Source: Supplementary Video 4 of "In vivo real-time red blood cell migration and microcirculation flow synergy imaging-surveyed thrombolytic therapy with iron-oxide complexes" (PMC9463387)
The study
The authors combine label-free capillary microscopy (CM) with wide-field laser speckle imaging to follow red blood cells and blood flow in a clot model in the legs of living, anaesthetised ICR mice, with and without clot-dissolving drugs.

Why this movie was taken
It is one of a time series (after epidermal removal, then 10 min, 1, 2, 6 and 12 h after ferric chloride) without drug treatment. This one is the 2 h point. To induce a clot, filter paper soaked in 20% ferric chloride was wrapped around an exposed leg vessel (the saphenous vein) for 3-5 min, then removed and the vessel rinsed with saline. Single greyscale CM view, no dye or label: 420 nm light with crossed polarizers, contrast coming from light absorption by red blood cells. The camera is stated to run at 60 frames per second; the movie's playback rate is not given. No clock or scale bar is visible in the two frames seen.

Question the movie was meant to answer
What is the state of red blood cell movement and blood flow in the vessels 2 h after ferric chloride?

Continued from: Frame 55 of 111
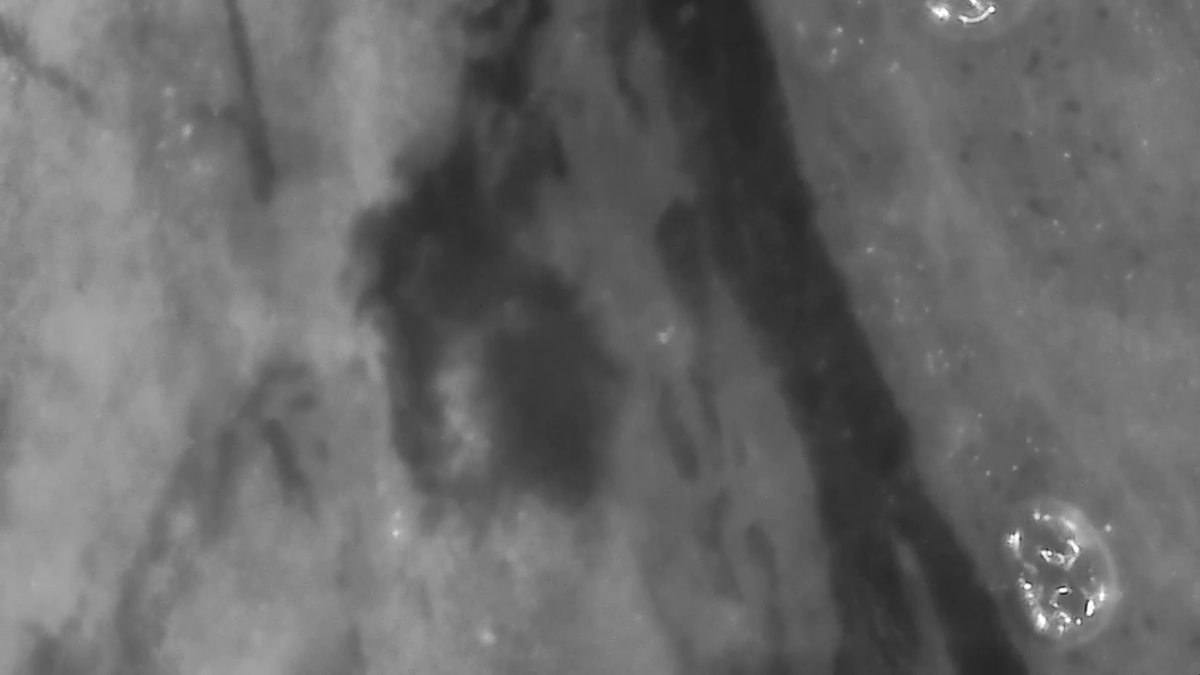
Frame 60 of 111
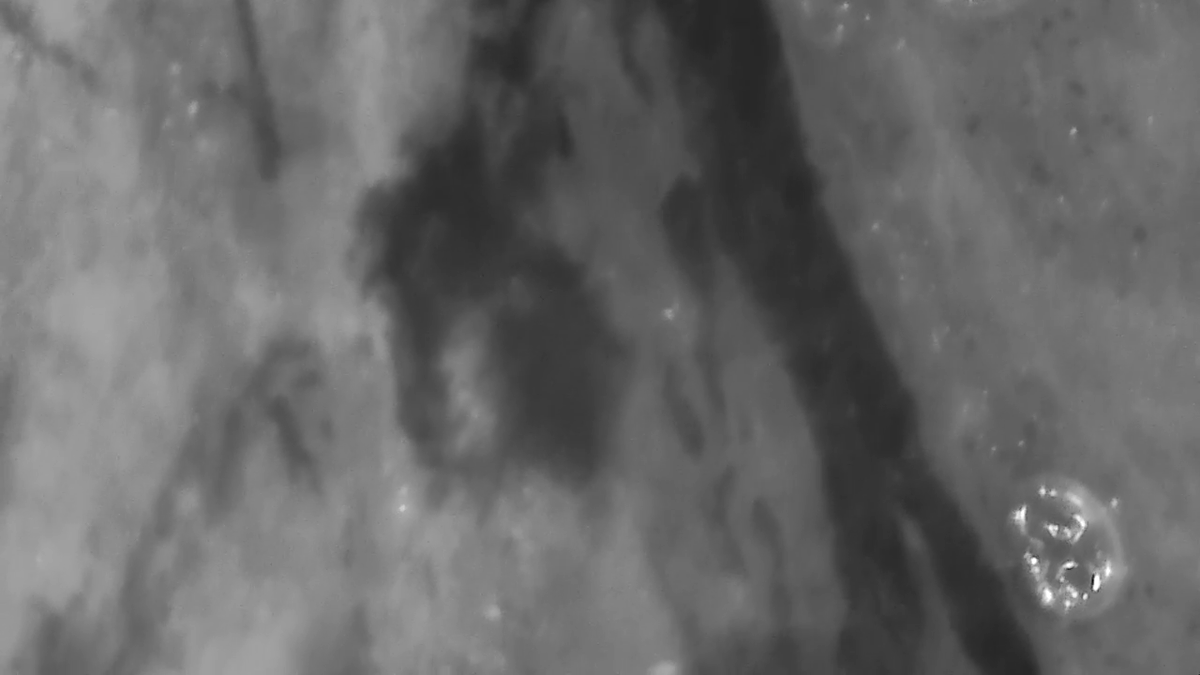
The leg tissue ends its rest abruptly: it is still at frame 56, moves off at 57, goes fastest into 58 and is already slowing by 60. No regular interval separates this from the earlier steps, so its cause stays open between breathing, muscle contraction and a shift of the leg.

The shift runs obliquely but largely along the large vessel, from its fork toward the undivided trunk. If this is a vein, that is the direction blood would normally drain, so the movement could easily pass for flow. However, the fork, side-branch stump and thin vessel's end move with it by similar amounts, and no gap or clump outruns the walls.

The red cell mass keeps its pale centre and upper-lobe streak, again fitting clotted or tissue-held blood. Flow in the large vessel remains unresolved.

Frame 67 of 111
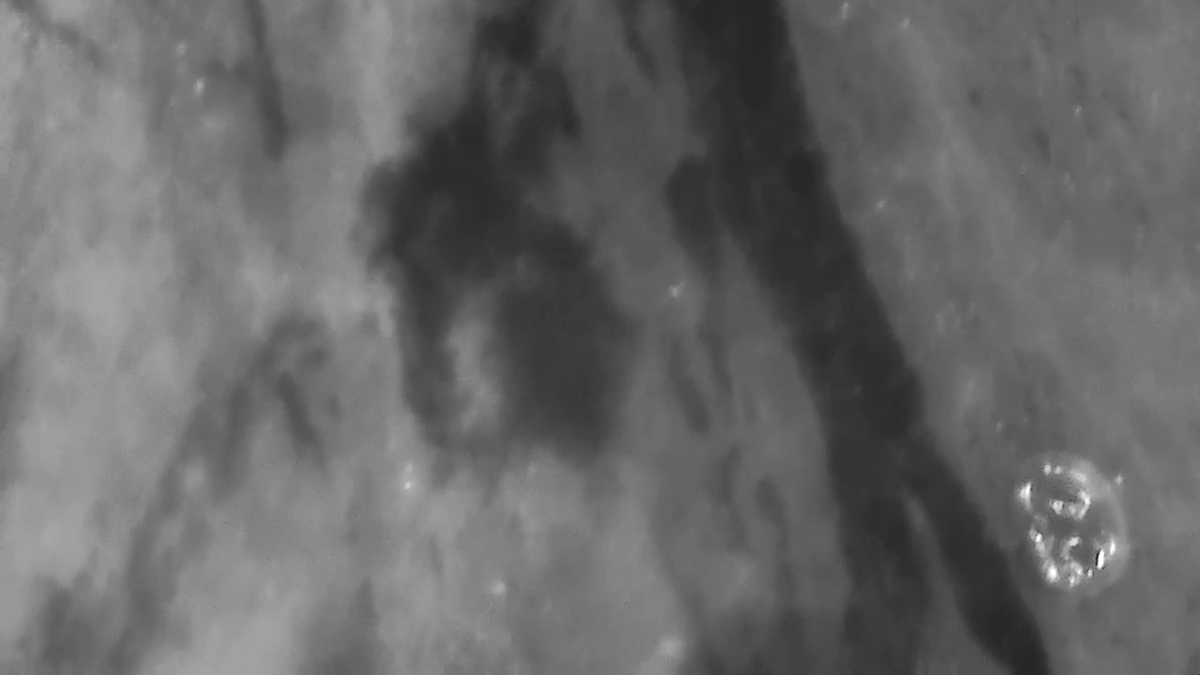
The leg tissue continues to slide obliquely, largely along the large vessel from fork to trunk, and still carries the red cells with it. After a brisk step at frame 61 it nearly stops at 64 to 66, then steps off again in frame 67, where fine detail also smears. The stop-and-go pace shows no regular beat.

The near stop again shows no red cells advancing on their own. The mass keeps its pale centre, upper-lobe streak and nearby short dark segments in the same arrangement, and no blood spreads into the surrounding tissue, again fitting clotted or tissue-held blood. In the large vessel, no gap or clump visibly outruns the fork or side-branch stump. Its column remains densely filled with red cells, so slow or featureless flow cannot be told from stasis.

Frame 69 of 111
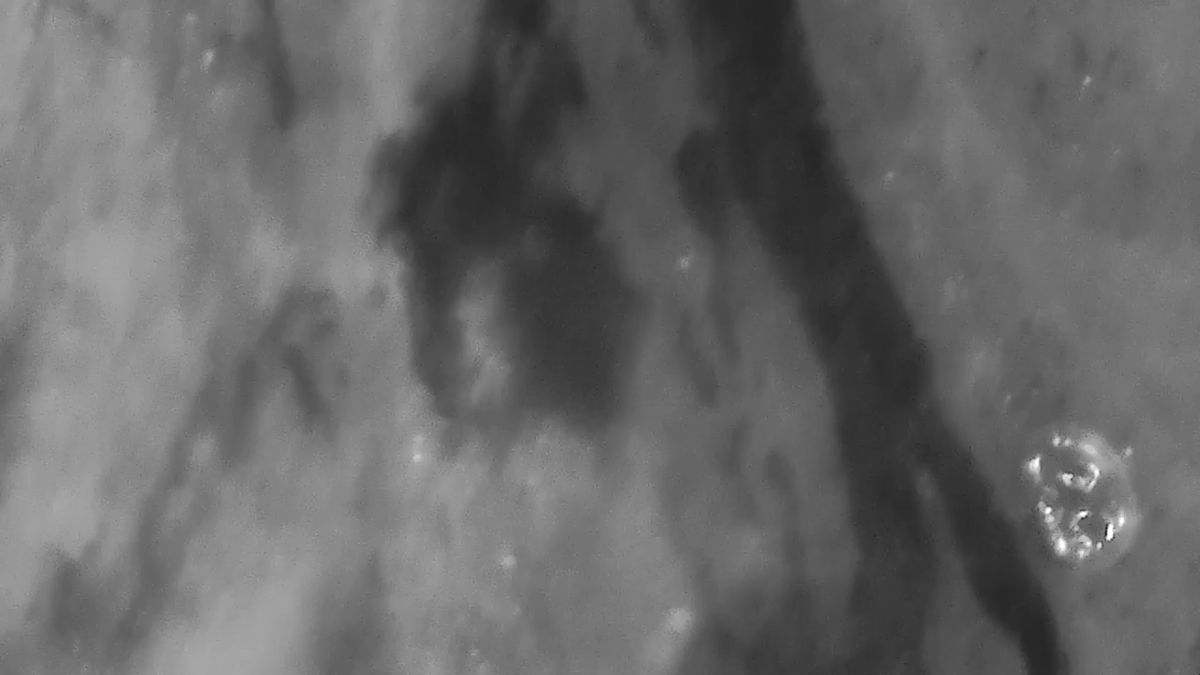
The leg is being carried by a sustained quick movement: the tissue takes two more steps in the same direction, each about twice the one into frame 67. Breathing cannot be read from it, because the quick steps so far fall at uneven intervals, near frames 16, 26, 41, 49, 58, 61 and 67, and the first two ran the opposite way. A muscle contraction or a shift of the leg under the microscope fits as well.

The movement again runs largely from fork to trunk, but the fork, side-branch stump, thin vessel's end and red cell mass travel together, so no red cells gain on the vessel walls. The mass keeps its paler centre and lobes through this disturbance, as clotted or tissue-held blood should. The large vessel's mottling fades with motion blur, so its flow remains unresolved.

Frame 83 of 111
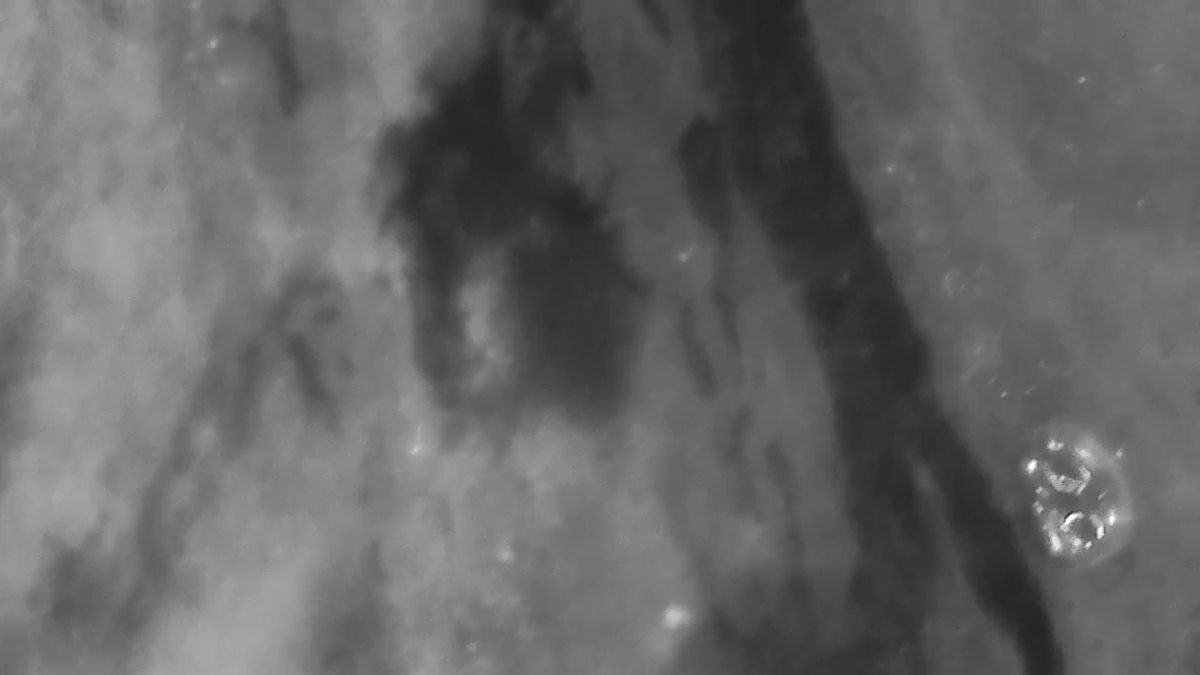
The leg tissue now finishes its quick movement, slows after a last small step at frame 74, turns around frame 76 and creeps back, picking up pace only in the last frame. The turn is an elastic-looking reversal, as recoil of the leg or body would give, but it came about 42 frames after the previous turn and nothing identifies the force behind it.

The reversal also tests for flow: blood draining from fork to trunk should keep going when the tissue turns back, but no red cell clump or gap does so. The large vessel's mottling returns as focus sharpens, with no part visibly outrunning the fork or side-branch stump, so slow or featureless flow still cannot be excluded.

The red cell mass keeps its ragged edge, upper-lobe streak and paler centre through the reversal, without visible sloshing or seepage. Its cells are probably held in clot or tissue, as before.

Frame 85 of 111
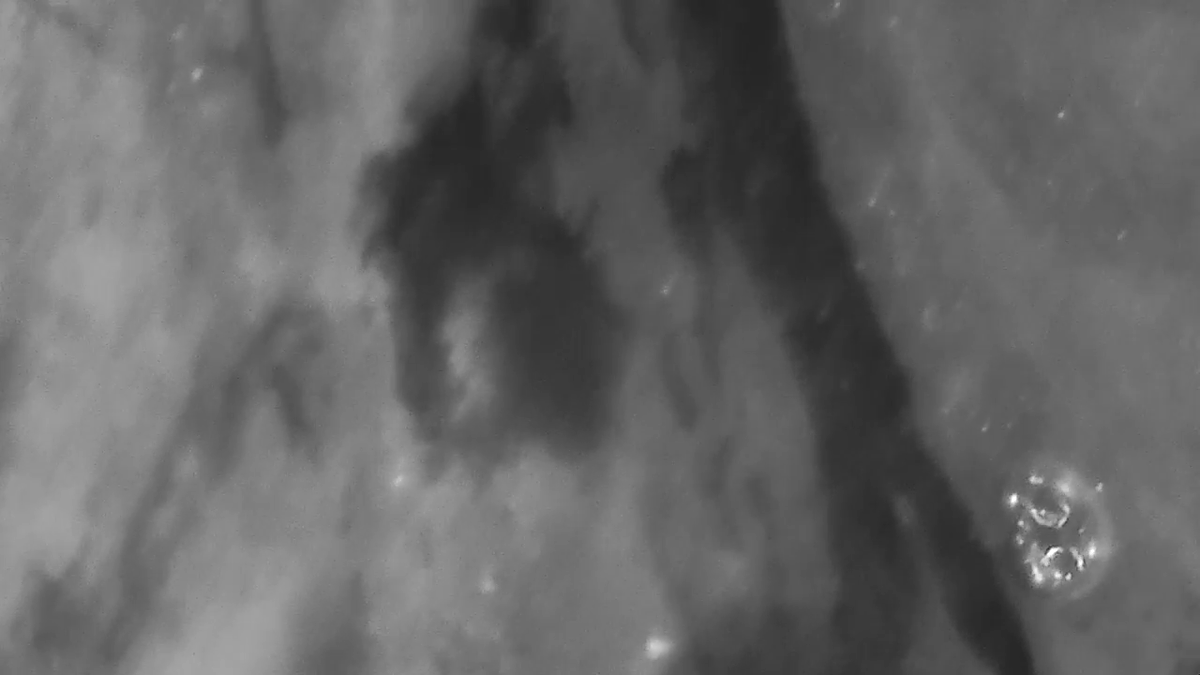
The leg tissue speeds up from its gentle return drift into two large steps, moving obliquely to the large vessel, rather more across it than along it, with the lengthwise part running from trunk toward fork. These continue the reversal that began near frame 77 and are the fastest tissue movement since frame 16. Recoil, a muscle twitch or a shift of the leg would all fit.

The fork, side-branch stump, pale fleck and red cell mass all travel by about the same amount, so no red cells gain or lose ground along the vessel walls. The mass keeps its ragged edge and paler centre, and nothing is visibly shed, as before. Its upper-lobe streak and the large vessel's mottling soften as motion smears fine detail, so that fading does not mean blood is moving. The large vessel's flow remains unresolved.

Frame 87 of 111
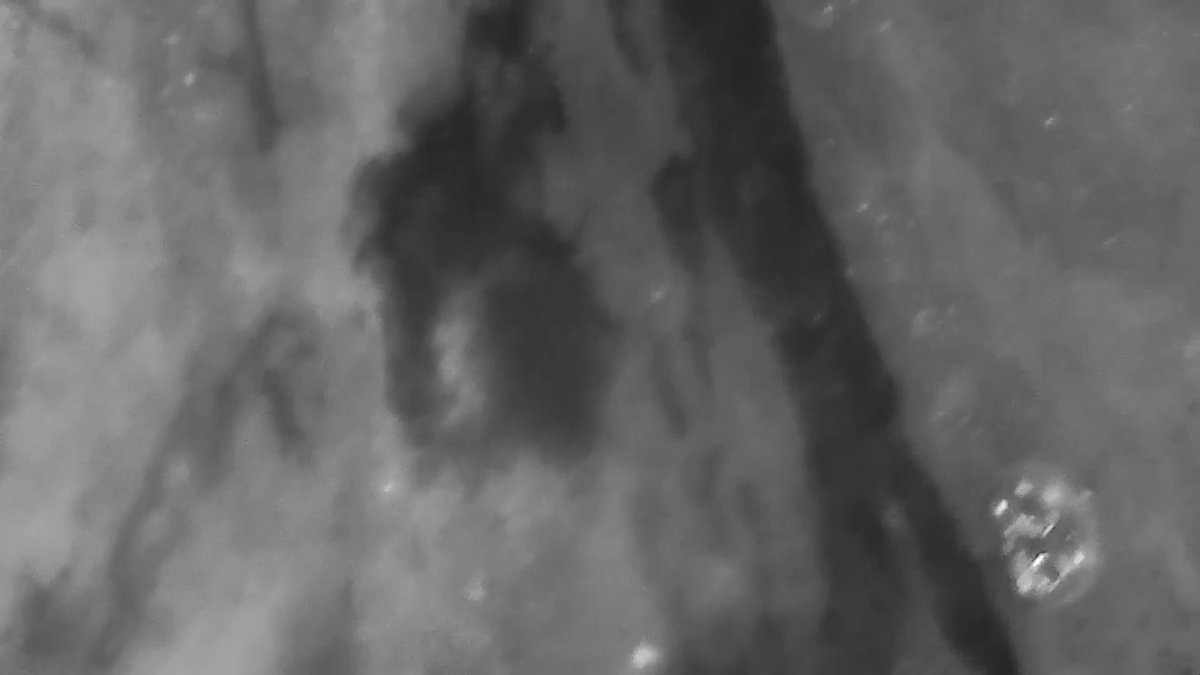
The tissue slows sharply without stopping, taking two much smaller steps that run mostly across the large vessel, with only a small part along it. Fine detail partly sharpens in frame 86, as expected when movement slows. The tissue is still heading the same general way as in frames 84 and 85, so this looks like an uneven continuation of one movement, of unknown cause.

Red cells still show no transport of their own. The fork, side-branch stump and red cell mass shift by similar amounts, and the mass keeps its paler centre and ragged edge without visible shedding. A mainly sideways step should not disguise flow along the large vessel, yet no gap or clump advances there. The blurred detail and very short interval still leave slow or featureless flow possible.

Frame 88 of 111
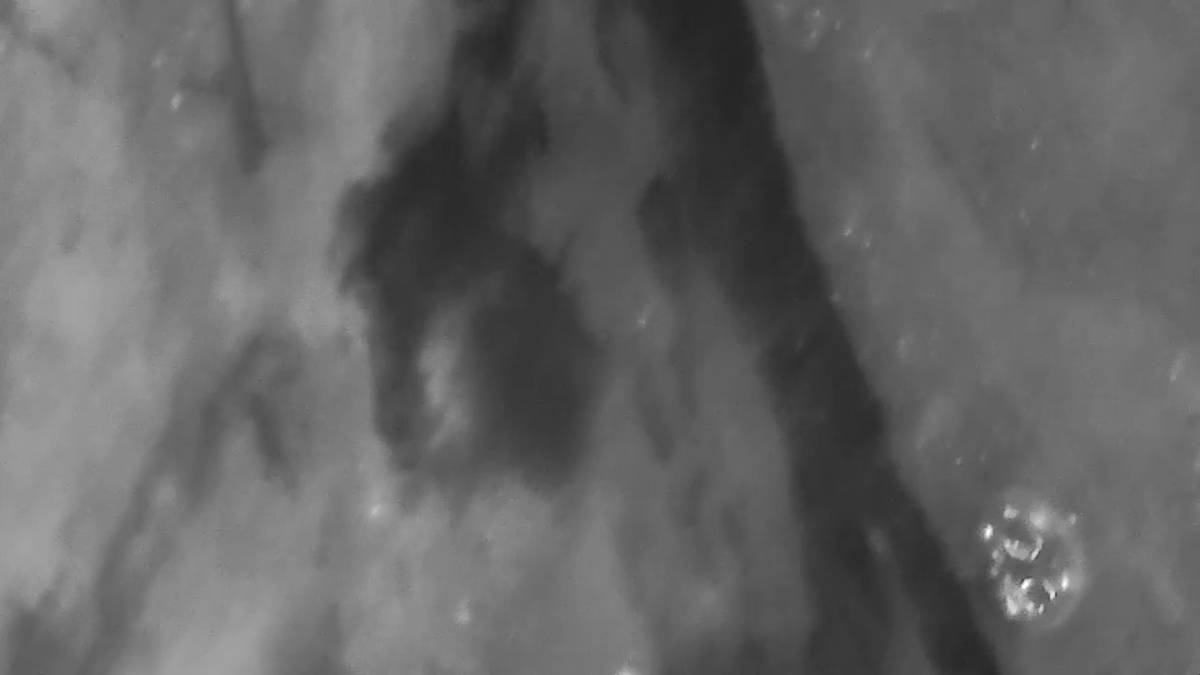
The leg tissue takes its largest single step so far, oblique to the large vessel, somewhat more across than along it, with a substantial part again running from trunk toward fork. The small steps at frames 86 and 87 were therefore a lull within one uneven movement. Its overall course is opposite to the push near frame 69, but whether it is recoil, a muscle twitch or a shift of the leg cannot be told.

This step also runs against the expected venous drainage, so red cells draining toward the trunk should lag behind the vessel walls. No gap or clump visibly does, although one frame is too short to detect slow flow and an evenly packed column offers little to track. The fork, side-branch stump, thin vessel's end and red cell mass shift by similar amounts. The mass keeps its paler centre and ragged edge, again fitting clotted or tissue-held blood.

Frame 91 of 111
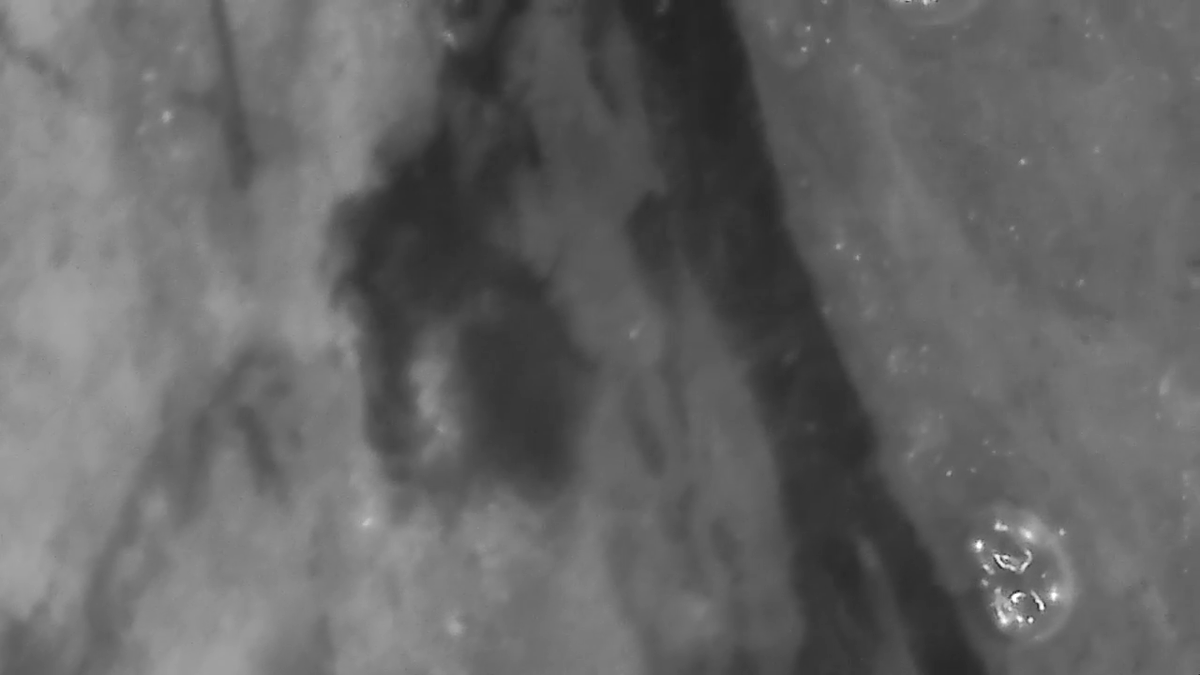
The leg tissue brakes and comes almost to rest. It takes one more step, partly from trunk toward fork, in the first frame, about half as much in the next, and barely moves in the last. The halting movement that began just before frame 85 therefore ends by settling gradually, as soft tissue does after any displacement, so the settling does not identify the cause.

As the tissue stops, the red cell mass regains its upper-lobe streak and the tissue beside the large vessel its fine detail, supporting blur as the cause of their fading. The mass keeps its paler centre and ragged edge and does not slosh on as the tissue stops, again as clotted or tissue-held blood should behave. The thin vessel's end, stump and fork stop along with it. In the large vessel no gap or clump visibly continues past the walls, but the still period is too short to exclude slow or featureless flow.

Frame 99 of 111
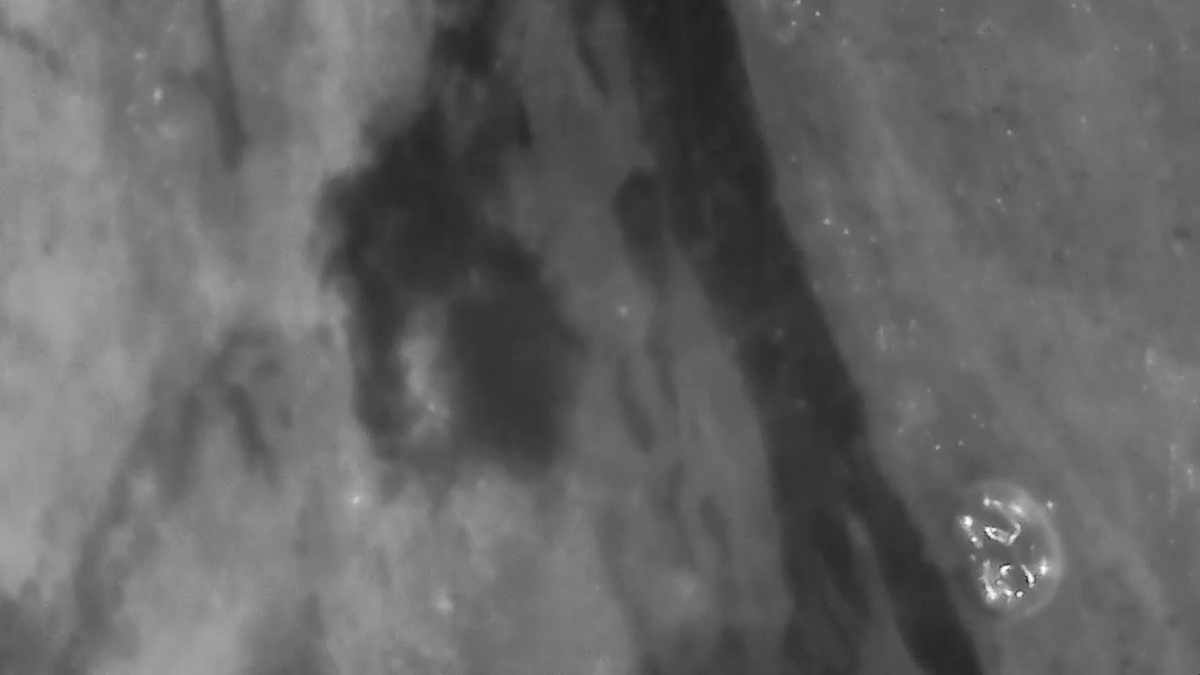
The leg tissue does not rest but turns gently, moving across the large vessel at frames 92 and 93 and then mostly along it from fork toward trunk. It is fastest at frame 97 and nearly still by 99. Its steps are only a fraction of those at frames 68 or 88, and this turn comes about 15 frames after the last one, against about 42 before that. Such uneven timing argues against reading regular breaths into the movement, although breathing may contribute.

The direction is that of expected drainage, yet the large vessel's pale fleck, side-branch stump, fork and thin vessel's end advance by about the same amount. No red cell clump or gap outruns the walls, although dense, featureless or slow flow would still escape notice. As the movement fades, the red cell mass keeps its lobes, pale centre and ragged edge, with no visible recirculation or shedding. Its cells again behave as if held in clot or tissue.

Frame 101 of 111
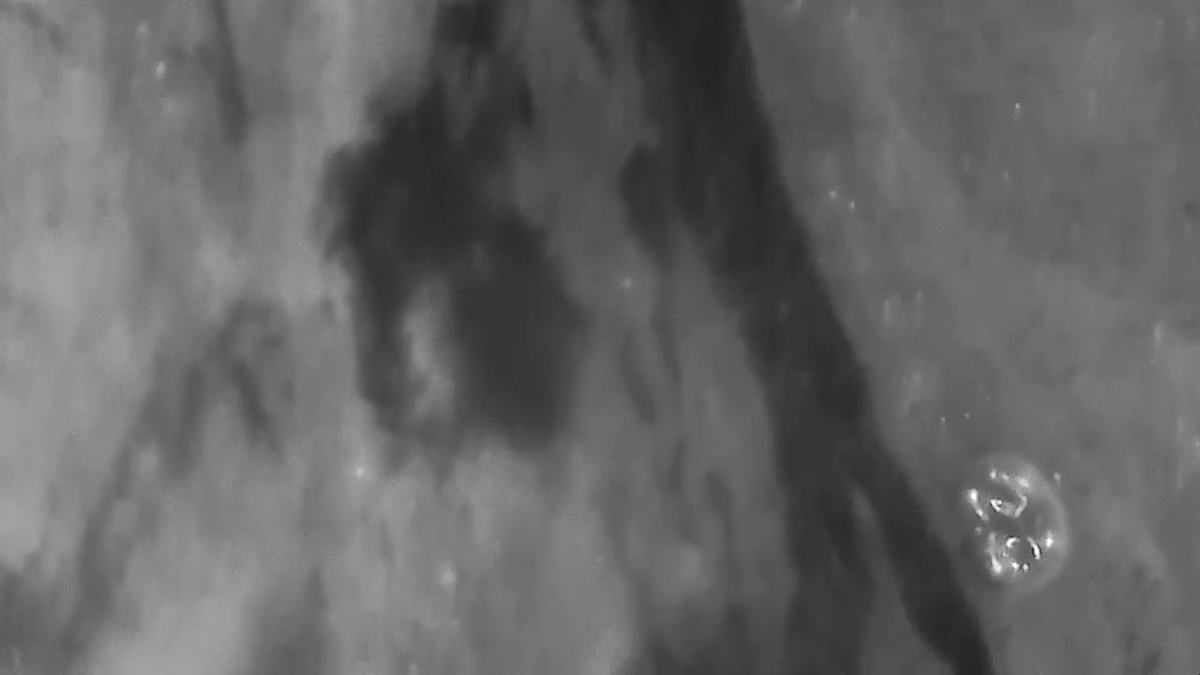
The leg tissue sets off again after the near stop at frame 99, with two brisk steps, the second about twice the first, mostly along the large vessel from fork toward trunk. This is faster than the gentle movement before the pause, so the tissue is again being carried in uneven stages with no fixed interval.

The side-branch stump, fork, thin vessel's end and red cell mass advance by about the same amount, so no red cells visibly gain on the vessel walls. The mass keeps its lobes and pale centre without shedding, again as held blood would. The large vessel's mottling and flecks blur by frame 101, so its flow remains unresolved.

